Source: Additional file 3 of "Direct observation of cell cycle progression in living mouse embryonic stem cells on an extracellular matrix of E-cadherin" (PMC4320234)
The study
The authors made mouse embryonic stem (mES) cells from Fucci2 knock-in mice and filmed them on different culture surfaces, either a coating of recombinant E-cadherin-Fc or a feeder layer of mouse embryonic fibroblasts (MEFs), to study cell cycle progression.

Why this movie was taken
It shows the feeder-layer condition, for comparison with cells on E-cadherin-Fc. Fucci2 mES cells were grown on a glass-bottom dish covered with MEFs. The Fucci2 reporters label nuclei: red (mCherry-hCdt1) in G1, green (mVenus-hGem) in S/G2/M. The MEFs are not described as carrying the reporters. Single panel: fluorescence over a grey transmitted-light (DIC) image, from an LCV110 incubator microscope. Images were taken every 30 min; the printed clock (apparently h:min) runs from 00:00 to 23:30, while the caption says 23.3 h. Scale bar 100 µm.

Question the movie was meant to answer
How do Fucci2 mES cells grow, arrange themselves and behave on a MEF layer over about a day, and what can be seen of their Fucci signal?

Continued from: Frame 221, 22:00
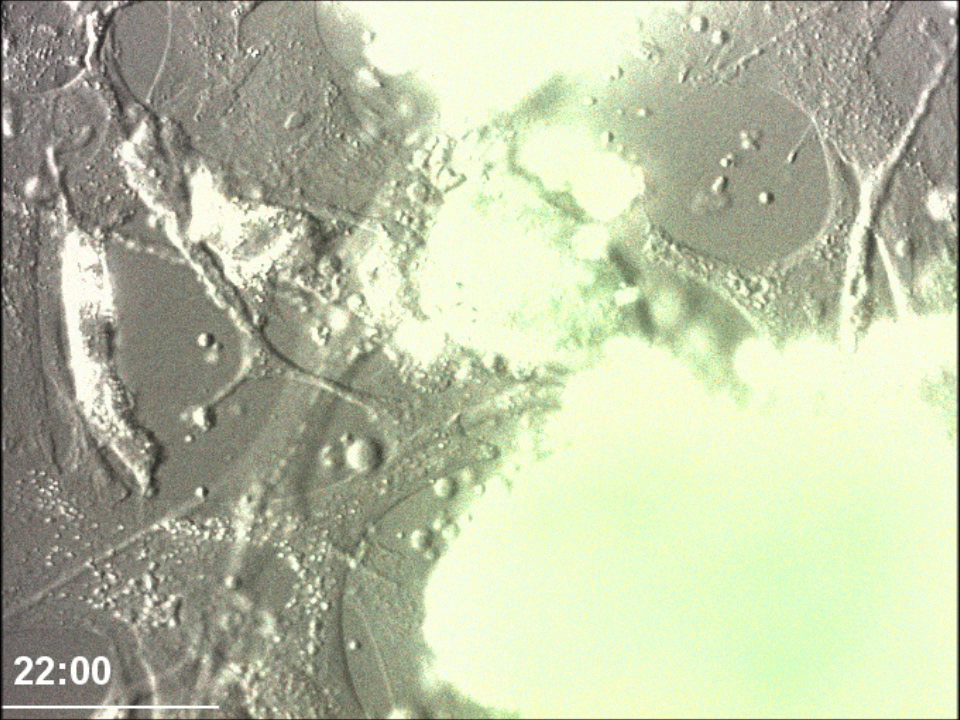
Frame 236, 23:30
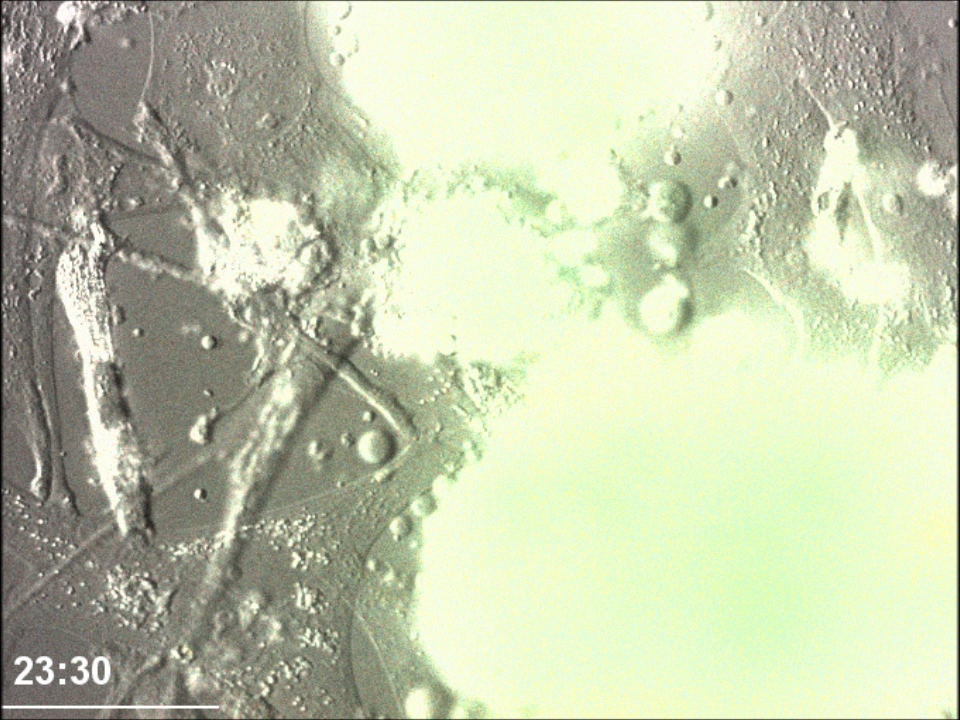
The ES colonies end the day crowding into an almost continuous aggregate. The recently arrived colony advances and broadens until its margin reaches the fused pair, whose dome presses against the large colony. E-cadherin adhesion probably stabilizes these contacts, although glare hides any seams. The dome is near saturation again by 23:30, so its earlier dimmer texture was transient, which favours a change in shape or overlying cells over G1 entry. A bright sphere stands in the remaining cleft by 22:30 and granular ones join it from 23:00, some about 20 µm across. Their granular surfaces suggest extruded, dying cells, but rounded living cells cannot be excluded.

Feeder tension continues. The lamella below the pair retracts to a taut edge by 22:30, reopening the gap. A granular cell compacts into a mound where processes converge, and the Y-shaped fibroblast beside it keeps one arm as a straight process reaching to that edge. On the far side of the aggregate, the fibroblast strut anchored to the large colony, forked by 22:30, collapses into a short, bright body by 23:30, probably after losing anchorage.

Over the day, feeders allow cohesive, domed colonies that enlarge visibly through fusion. Apart from the probable divisions in the smaller colony at 04:00, proliferation is unmeasured: stacking and saturation hide single nuclei and any G1 cells.

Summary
Mouse ES cells grow here as cohesive, domed colonies among motile feeder fibroblasts. E-cadherin adhesion and cortical tension probably round and join the colonies, and feeders may pull on them through their processes. The smaller colony, probably only a few cells, tenses into a four-cornered shape (03:00), rounds and separates into daughter-sized lobes (03:30–04:00) as its mVenus-hGem drops about tenfold by 04:30, respreads, regains hGem, then domes up and fuses with a neighbour by 09:00. This pair becomes ovoid at 13:00, lumpy by 14:30 and grows a neck by 17:00. The original large colony apparently merges with an adjacent clump by 06:00 and with a second large colony by 17:00, then covers or takes in another clump by 21:00. A further colony reaches the pair by 22:00, leaving a nearly continuous aggregate at 23:30. Throughout, feeders extend, detach, contract and respread, opening and closing gaps. One round of division is well supported; most visible enlargement still comes from fusion and colonies moving into view.

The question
The movie answers this partly. It shows arrangement and behaviour clearly: separate compact colonies at 00:00, a bilobed aggregate at 09:00, one margin shared by the two large colonies at 17:30 and near-confluent mounds at 23:30. It does not measure growth, because fusion, displacement and thickening all enlarge the bright area. mVenus-hGem is visible as diffuse, regional signal, consistent with many cells in S/G2/M, and can be followed through mitotic exit only in the smaller colony (03:30–04:30). Elsewhere stacking hides nuclei, and saturation from 17:30 hides most differences. No hCdt1-positive nucleus is seen, but none is visible in the companion E-cadherin-Fc movie either, even in newly divided cells that have lost hGem; missing hCdt1 therefore cannot be read as missing G1. In that companion movie ES cells stay single and each nucleus and division can be followed, as expected from work in which this coating prevents colony formation [PMC1762325]. Feeder-supported stacking thus makes cell cycle tracking impractical here. Sizes rest on the printed bars, which give unusually large nuclei (about 30 µm), so absolute lengths may be overstated.

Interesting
1. Feeders may help assemble colonies. A clump travels about 50 µm along a process (09:00–10:00), but when a granular cell's tethers shorten (15:30–16:30) its clump stays nearly still and the ES pair does the approaching. I am moderately confident in traction for the first case and have little evidence for it in fusion. Traction-force imaging, cutting processes by laser, or inhibiting myosin only in feeders would test it.

2. The smaller colony's hGem falls abruptly as its cells round and separate, and recovers over the next hours, roughly doubling from 06:00 to 07:30 before it domes. The large colony keeps most of its signal meanwhile. I am fairly confident this is mitotic exit followed by S-phase entry; the timing suits a 2–4 h G1 [PMC3083515], though one patch returning by 05:00 may be an undivided cell. Confocal stacks with a constitutive nuclear marker would show how many cells divide together.

3. Spheres gather at colony margins and clefts (13:00, 22:30–23:30), and one joins the margin at 13:30. The larger ones are near the size of newly divided cells, so they could be mitotic cells, extruded or dying cells, or living cells being reincorporated. I am fairly confident of the accumulation, unsure of their identity. Live caspase and membrane-integrity dyes, a chromatin marker and sparse lineage labels would distinguish the fates.

